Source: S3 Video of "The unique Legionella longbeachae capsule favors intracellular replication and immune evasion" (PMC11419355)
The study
L. longbeachae is a bacterium that grows inside host cells and carries a gene cluster predicted to encode a capsule. The authors study this capsule and its role in infection, partly with a fluorescent reporter plasmid that follows activity of the capsule transporter promoter in live bacteria.

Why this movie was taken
It is the control for the reporter movies. Differentiated human THP-1 cells (macrophage-like) were infected for 1 h at 10 bacteria per cell with wild-type L. longbeachae, then washed. The bacteria carry a control plasmid with two copies of superfolder GFP in which the capsule promoters are replaced by triple stop codons. Blue: nuclei (Hoechst). Red: host cell membrane (CellMask Deep Red). Green: GFP from the control plasmid. The plasmid also encodes constitutive mKate2, not among the channels listed for this movie. Single panel, live Opera Phenix confocal imaging at 40x, one frame per hour from 2 to 23 h after infection. No scale bar or clock is visible in the frames seen.

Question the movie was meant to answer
Is there any green signal over time when the reporter lacks the capsule promoter, and if so, where and when?

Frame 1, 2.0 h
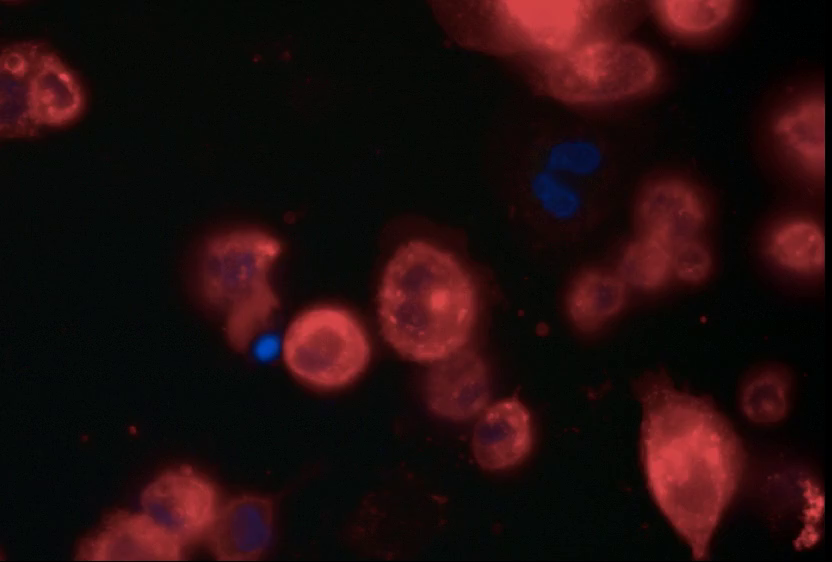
The THP-1 macrophages are about two hours into infection, and no sfGFP is detectable in or between them. In other work, *Legionella* taken up by host cells uses its Dot/Icm secretion system to inject effectors that build a vacuole where the bacteria multiply over many hours (PMC10100730). The capsule cluster may be regulated during that cycle, which the reporter strains are built to follow. Here triple stop codons replace the capsule promoters, so any sfGFP-channel signal would mean read-through, mKate2 bleed-through or autofluorescence. The silence is meaningful: the companion recording of this same field (S4 Video) shows mKate2-positive bacteria, mostly short rods in cell-free space, with a longer one over the right-hand cluster and a brighter one at the lower-left cells, and none of them gives sfGFP.

Most host cells look intact: CellMask outlines rounded bodies around dim Hoechst-stained nuclei, and one large cell tapers into a process, as adherent macrophages do. Bright CellMask spots and rings inside several cells are probably endocytosed membrane. A small, intensely Hoechst-bright body fits the condensed nucleus of a dying cell. A pair of nuclei with almost no CellMask around them may belong to a very flat or damaged cell; an mKate2-positive rod touches one of these nuclei, so it may already be infected, though projection cannot prove uptake.

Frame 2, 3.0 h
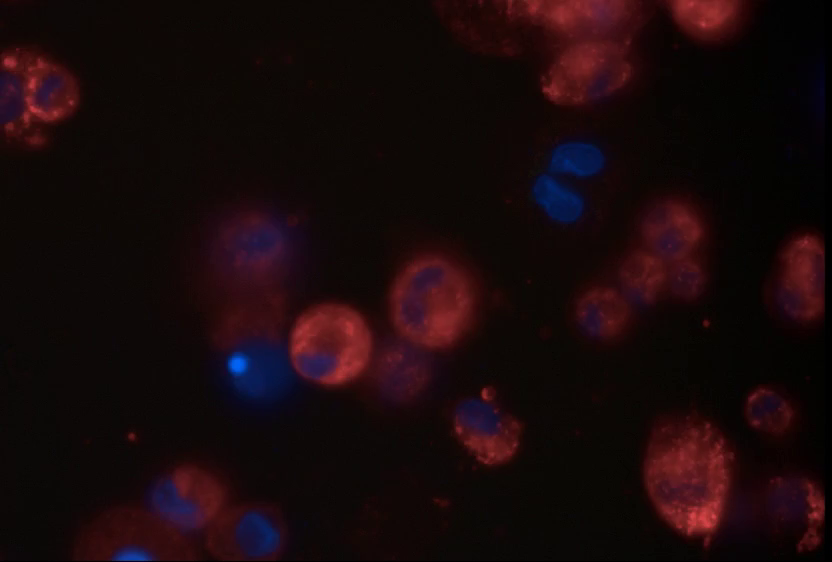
The macrophages are probably moving labelled surface membrane inward. CellMask is dimmer overall and, in the large tapered cell and the small cell near the centre, more granular, with many small spots replacing the smoother glow. Constitutive endocytosis into endosomes would do this within an hour, though bleaching and a focus shift could also contribute to the dimming. Hoechst is brighter in most nuclei, including the pair with little CellMask, which fits continued dye entry and DNA binding rather than a change in the DNA.

The brightest cell body at the upper edge is gone, leaving a thin granular CellMask film and a smaller nucleated cell, so it probably crawled off, detached or flattened. The large tapered cell has pulled in its ruffled edge and shortened its process, as macrophages do when they remodel their actin and adhesions. The small cell now carries a rounded CellMask-positive protrusion beside its nucleus, possibly a bleb; one bleb does not establish death. The condensed, Hoechst-bright body persists, now beside a diffuse Hoechst-stained area, probably an out-of-focus nucleus.

There is still no detectable sfGFP. The companion mKate2 recording shows one short, dim rod at the nucleus of the large central cell, so a probably infected macrophage is among the silent ones.

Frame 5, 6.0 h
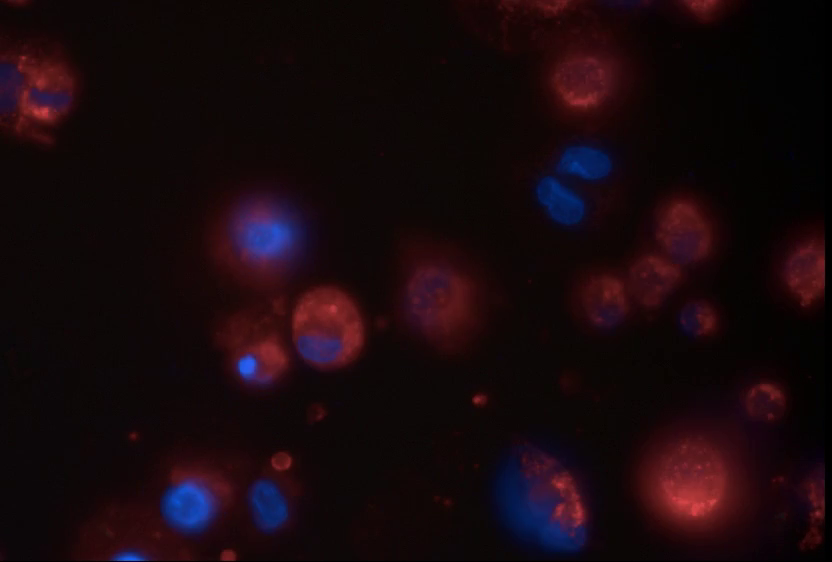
The macrophages are actively repositioning and changing their adhesion, while the promoterless reporter stays almost silent. Only barely visible sfGFP-channel traces appear, on one elongated bacterium at the lower-left cells at 5 and 6 h and on one near the right edge at 6 h. The companion mKate2 recording shows bright bacteria at exactly these places, so weak read-through or mKate2 bleed-through is likelier than noise. The large tapered cell loses its process and becomes round by 4 h, then appears hazy at 6 h, probably because it has thickened or lifted from the substrate. Cells in the right-hand cluster also move, and one small cell separates by 5 h.

The small cell moves away from its CellMask-positive protrusion, which stays behind as a particle; this was therefore shed membrane or adjacent debris rather than a persistent bleb. By 6 h that cell has left its place, and granular CellMask signal lies against a strongly Hoechst-stained nucleus that entered from below. Overlap is possible, but engulfment is not shown.

The condensed nucleus now sits with a second Hoechst area in a CellMask-positive body, consistent with nuclear fragmentation or uptake by a neighbour. Hoechst rises sharply in only some nuclei, perhaps from uneven dye entry, permeability or focus.

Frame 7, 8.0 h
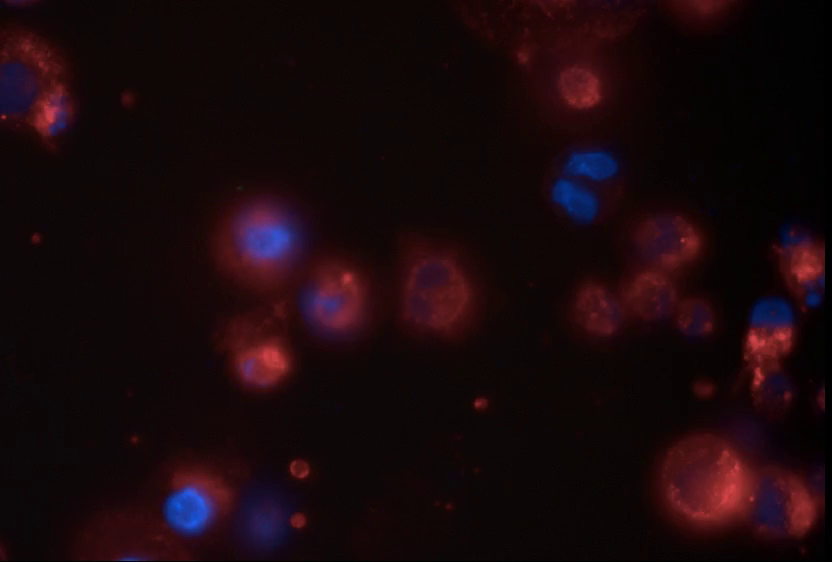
The macrophages keep migrating and remaking contacts while the control reporter remains essentially silent. A tiny sfGFP-channel speck appears beside the hazy, Hoechst-bright cell at 8 h. The companion mKate2 recording shows a bright bacterium at the same spot, so the speck is bacterial rather than host autofluorescence or noise; slight read-through and mKate2 bleed-through remain the candidates. Inside the central macrophage the same recording shows a dim, lengthening rod that gives no sfGFP.

The Hoechst-rich cell with granular CellMask leaves by 7 h, taking both signals with it, which favours one motile cell over the overlap I suggested earlier. At 8 h a similar cell near the right edge is polarised, its nucleus at one end and CellMask-rich membrane drawn toward a small neighbour; hourly sampling cannot prove it is the same one. The separated small cell is back against its cluster.

The condensed nucleus fades over these two hours inside its CellMask-positive body. Digestion after uptake by a neighbour would do this, as would chromatin breakdown or a focus change. A faint CellMask rim around the paired nuclei, which shift together, suggests a binucleate cell or close sisters.

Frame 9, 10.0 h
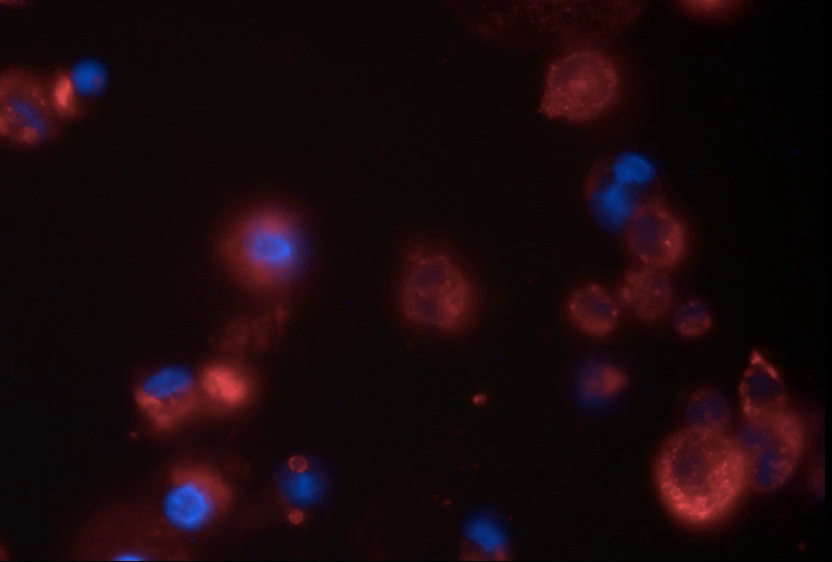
The control reporter stays silent through 10 h. The sfGFP speck seen at 8 h is absent at 9 and 10 h, as is the mKate2-bright bacterium beneath it in the companion recording, so a drifting or swimming bacterium left the spot. In the central macrophage that recording shows one rod growing into a bright filament by 10 h; an elongating intracellular bacterium is likely, and it gives no detectable sfGFP.

The macrophages, meanwhile, differ in how they move. The small round cell near the upper edge widens and gains a pointed margin, as a cell does when it flattens onto the substrate, though a focus change could add to this. At the far left, a small cell separates from its large neighbour with its Hoechst-bright nucleus leading and CellMask-rich membrane behind, the polarity of an amoeboid cell with a rear uropod. The round cell beside the central macrophage, in place since 2 h, blurs and leaves by 10 h; the Hoechst-bright cell now beside the CellMask-positive body may be this one. The paired nuclei travel together within one faint CellMask rim to touch the cluster, strengthening the case for a binucleate cell.

The CellMask-positive body loses its last visible Hoechst and shifts away from a faint membrane patch, probably residue left on the substrate. Digestion remains possible, but the body also blurs, so focus could hide remaining DNA.

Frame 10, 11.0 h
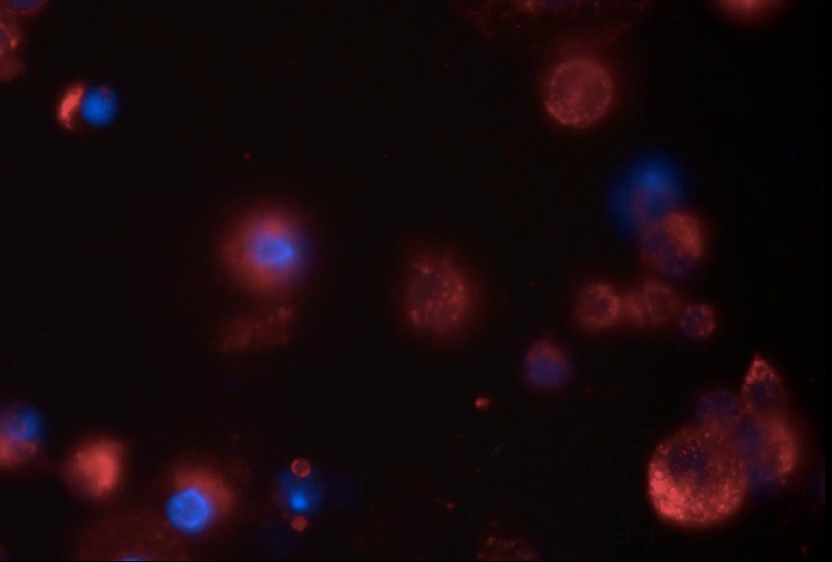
The macrophages stay motile and the control reporter remains silent inside them, even though the companion mKate2 recording now shows a bright filament and a few dimmer rods within the central macrophage. One faint, thin sfGFP-channel speck appears in cell-free space at 11 h, away from the 8 h speck. It coincides with a very mKate2-bright bacterium outside the cells, so the trace comes from that bacterium, through weak read-through or mKate2 bleed-through, and not from debris.

The Hoechst-bright cell beside the CellMask-positive body migrates to the left edge, and the body travels a similar distance behind it, leaving the faint membrane patch in place. The body is therefore either crawling itself or being towed by an unseen tether. Active crawling would make it a living cell with its nucleus out of focus, weakening my digestion idea.

The upper round cell loses its pointed margin and is circular again, so the pointed edge I described at 10 h was transient, although the cell remains as wide. Near the lower edge, the Hoechst signal between two CellMask rings gains a compact bright spot. Chromatin condensation in a dying, blebbing cell is possible, but focus could also sharpen it, so the spot must persist to count.

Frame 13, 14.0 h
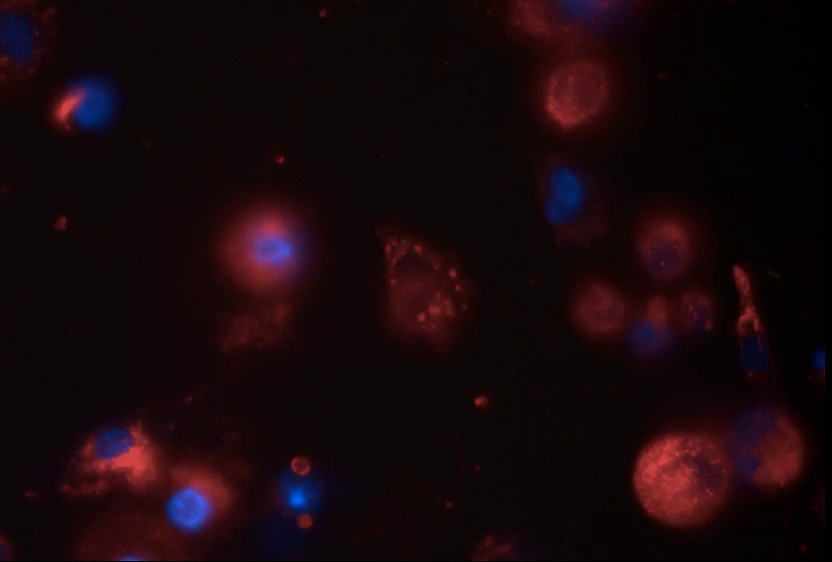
The macrophages are still alive and polarising, and the control reporter is still silent inside them. The central cell spreads into a pointed shape with larger CellMask vesicles, probably endosomes fusing, though focus also improved. The companion mKate2 recording shows why this cell matters: a bright filament lies along its extension and a growing group of dimmer rods beside its nucleus, so bacteria are very probably multiplying in it.

In the right-hand cluster, one cell stretches into a spindle, its CellMask-rich process reaching ahead of the nucleus. The small isolated cell polarises at 12 h, then joins neighbouring cells. The hazy Hoechst-rich cell, the one with paired nuclei, leaves the cluster and shows a bilobed or paired nucleus inside a faint rim, supporting a binucleate cell; mKate2-positive streaks beside that nucleus suggest it is infected too.

At the left, the CellMask-positive body and the neighbouring nucleus apparently change sides by 12 h, making simple towing less likely. By 13 h one nucleated cell is visible, and by 14 h it has a ragged, spread margin with thin fibres. Engulfment, overlap or departure of one partner all remain possible.

The compact Hoechst spot between the two rings has persisted in place, favouring condensed chromatin in a dying or dead cell. The 11 h sfGFP speck vanished; another beside the spindle cell at 14 h again coincides with an mKate2-bright bacterium outside the cells.

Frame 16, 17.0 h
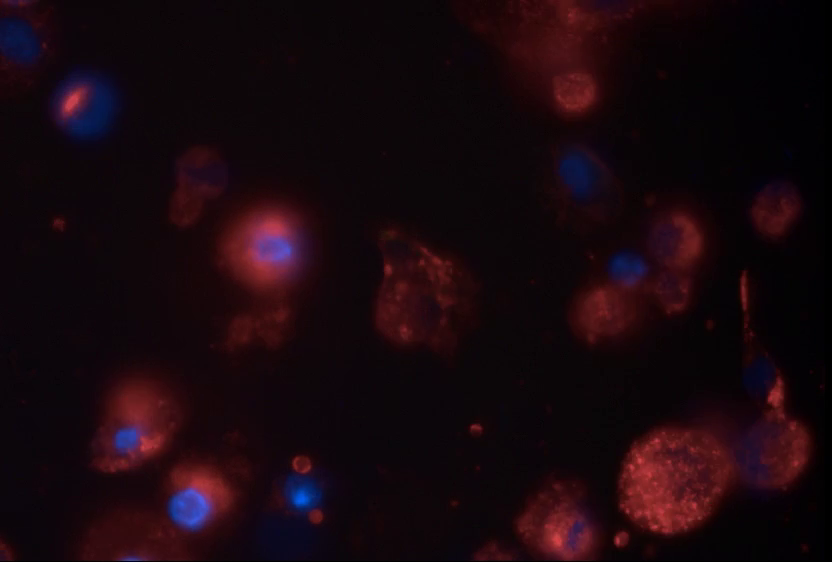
The control bacteria now give their first lasting sfGFP-channel trace inside a host cell: at 16 and 17 h a very faint streak lies in the extension of the central spread macrophage, exactly where the companion mKate2 recording shows the brightest bacterial filament. Dimmer rods fill the region beside the nucleus without clear sfGFP. The trace therefore follows the most strongly labelled bacteria, as weak read-through or mKate2 bleed-through would. The speck near the spindle cell is gone by 15 h.

The macrophages keep crawling, anchoring and changing shape. In the spindle cell, the process tip stays almost fixed while the nucleus shifts away by 15 h and the process thins. I suggested this process reached ahead; it now looks more like an adherent trailing tail, with CellMask-rich membrane gathering on the opposite side by 17 h.

The largest round cell widens and its CellMask resolves into dense puncta, probably endosomes in a cell that is spreading or swelling. The upper round cell instead shrinks after 15 h, through contraction, dying or a focus change.

The ragged left cell retracts its fibres by 15 h, and its nucleus looks more compact by 17 h, possibly early condensation. Several motile cells appear within single hours, so identities there are uncertain. The bilobed nucleus looks single at 17 h, so a lobed nucleus or overlapping pair remains possible.

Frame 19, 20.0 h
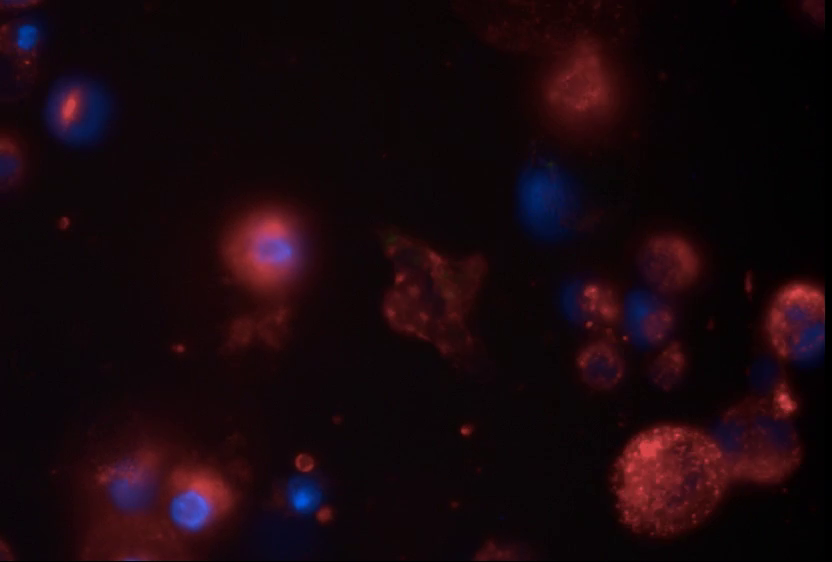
The control bacteria stay nearly silent, but the faint sfGFP-channel trace at the central spread cell persists from 18 to 20 h and extends from its pointed tip to a second area beside the nucleus. Both places coincide with dense mKate2-positive bacteria in the companion recording, where the group beside the nucleus packs into a cluster. The specks near the Hoechst-rich neighbour also lie on mKate2-bright bacteria. Vesicle autofluorescence is therefore less likely than weak read-through or mKate2 bleed-through from many bright bacteria.

In the right-hand cluster, CellMask scatters into vesicles by 18 h beside a Hoechst-bright nucleus with three compact lobes. That resembles apoptosis, but by 20 h the group resolves into two hazy Hoechst-rich cells and two small round cells, so overlapping motile cells that spread and then part explain it better. A polarised cell beside the spindle cell at 18 h is gone by 19 h, when a rounded cell, perhaps the same one, sits at the right edge.

The spindle cell's process breaks up, leaving a stranded remnant, which supports an adherent tail. The upper round cell re-expands by 19 h, making dying unlikely, and the ragged left cell's compact nucleus is broad again by 18 h, weakening my condensation idea unless focus or replacement explains it.

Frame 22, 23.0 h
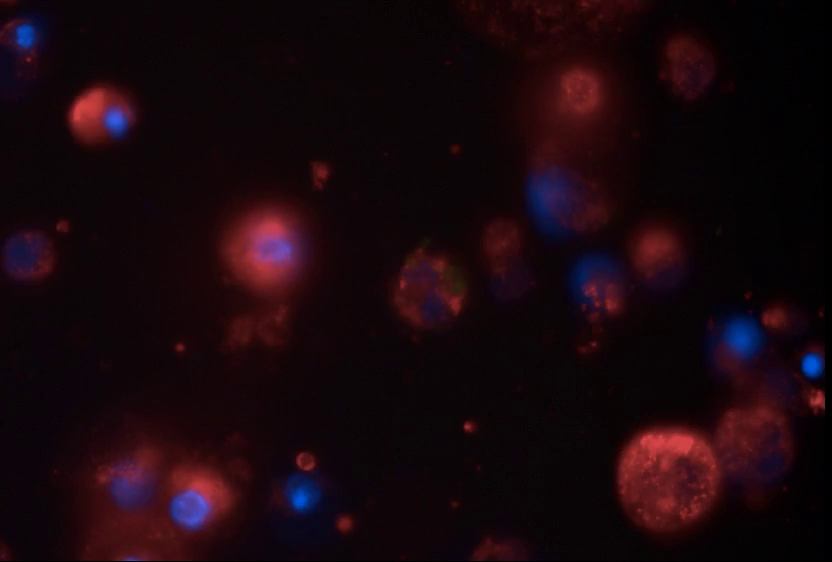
The control bacteria still give almost no sfGFP at 23 h, and the little that shows is tied to the heavily infected central cell. A streak at the tip of its extension and a patch inside strengthen slowly, and both stay with the cell when it pulls in its extensions and rounds up between 22 and 23 h. In the companion mKate2 recording two bright bacterial masses occupy the same places, the larger now a compact, rounded cluster like a crowded vacuole. The signal thus belongs to the bacteria; rounding and crowding concentrate it, so brightening alone does not show new expression, and weak read-through or mKate2 bleed-through could both explain it. A speck below the cell at 22 h is another mKate2-bright bacterium.

In the upper left cell, the Hoechst signal shrinks stepwise into a compact spot while CellMask rounds around it. Condensation is possible, but this nucleus was nearly as compact at 11 h before it broadened, and its total Hoechst changes little, so a change in cell height or focus may explain most of it. The largest cell's bright CellMask patch, present at 20 h, broadens under its edge, probably clustered endosomes.

The small bodies in the right-hand cluster shift separately and leave by 23 h, while a Hoechst-rich cell migrates away, as dispersing living cells would.

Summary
THP-1 macrophages were followed after exposure to *L. longbeachae* carrying a reporter without the capsule promoters. In other work, *Legionella* multiplies inside a modified vacuole (PMC10100730). mKate2 is not shown here, but the companion recording of the same field (S4 Video) shows it: scattered rods at 2 h, one dim rod in the central macrophage from about 3 h, a filament by 10 h, and dense bacterial masses by 20 h. Their area in that cell grew roughly 17-fold from 10 to 22 h, so bacteria very probably multiplied there; the paired-nuclei cell also carried some.

The macrophages stayed active from 2 to 23 h. CellMask dimmed sharply by 3 h, then held steady, and turned punctate, which fits endocytosis better than continuing bleaching. The large tapered cell lost its process by 4 h. Some small cells crawled, polarised and joined or left clusters, while the hazy, Hoechst-bright left-central cell hardly moved from 4 h. A spindle cell stretched by 14 h, left a thin adherent tail by 17 h, and its process had broken up by 20 h. The central cell spread by 14 h and rounded again by 23 h.

A few nuclei suggest death, but most cells did not visibly break down. sfGFP was nearly absent: faint passing traces from 5 h, then a lasting one in the central cell from 16 h.

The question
Almost no sfGFP-channel signal appears without the capsule promoters, although bacteria are present and multiply. None shows at 2 or 3 h. Barely visible traces at 5 and 6 h, and specks at 8, 11 and 14 h, coincide with individual bright mKate2-positive bacteria. The lasting trace begins at 16 h in the extension of the central cell, where the brightest filament lies, spreads to a second bacterial mass by 18 to 20 h, and is strongest at 22 to 23 h.

Where and when are therefore clear: on the brightest bacteria, mainly late in one heavily infected cell. Weak read-through or mKate2 bleed-through could cause it. In the reporter movies (S1 and S2), similarly mKate2-bright bacteria are roughly ten times brighter in sfGFP, provided the display scaling matches, so this background cannot account for that signal.

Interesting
1. The central cell's sfGFP-channel signal follows bacterial crowding. It stays on two mKate2-positive masses as the cell rounds, so I am confident it is bacterial, but unsure whether it is sfGFP. Bacteria with mKate2 but no sfGFP gene, or spectral imaging, would separate read-through from bleed-through.

2. In the largest round cell, a bright CellMask patch appears among the puncta at 20 h and broadens beneath one edge by 23 h. Endosomes may be clustering or fusing, perhaps through microtubule transport. Confidence is moderate, because focus or rotation could contribute. Z-stacks, LAMP1 or Rab labelling, nocodazole and uninfected cells would test this.

3. Nuclear compaction is uneven. A compact Hoechst spot near the lower edge stays in place from 11 to 23 h, with a few dim bacteria beside it; death is likely there, from infection, dye or light toxicity. The upper left nucleus also ends compact, but it was nearly so at 11 h and blurred in between, so its death is doubtful. A membrane-impermeant DNA dye, a caspase reporter, and unlit or uninfected controls would help.

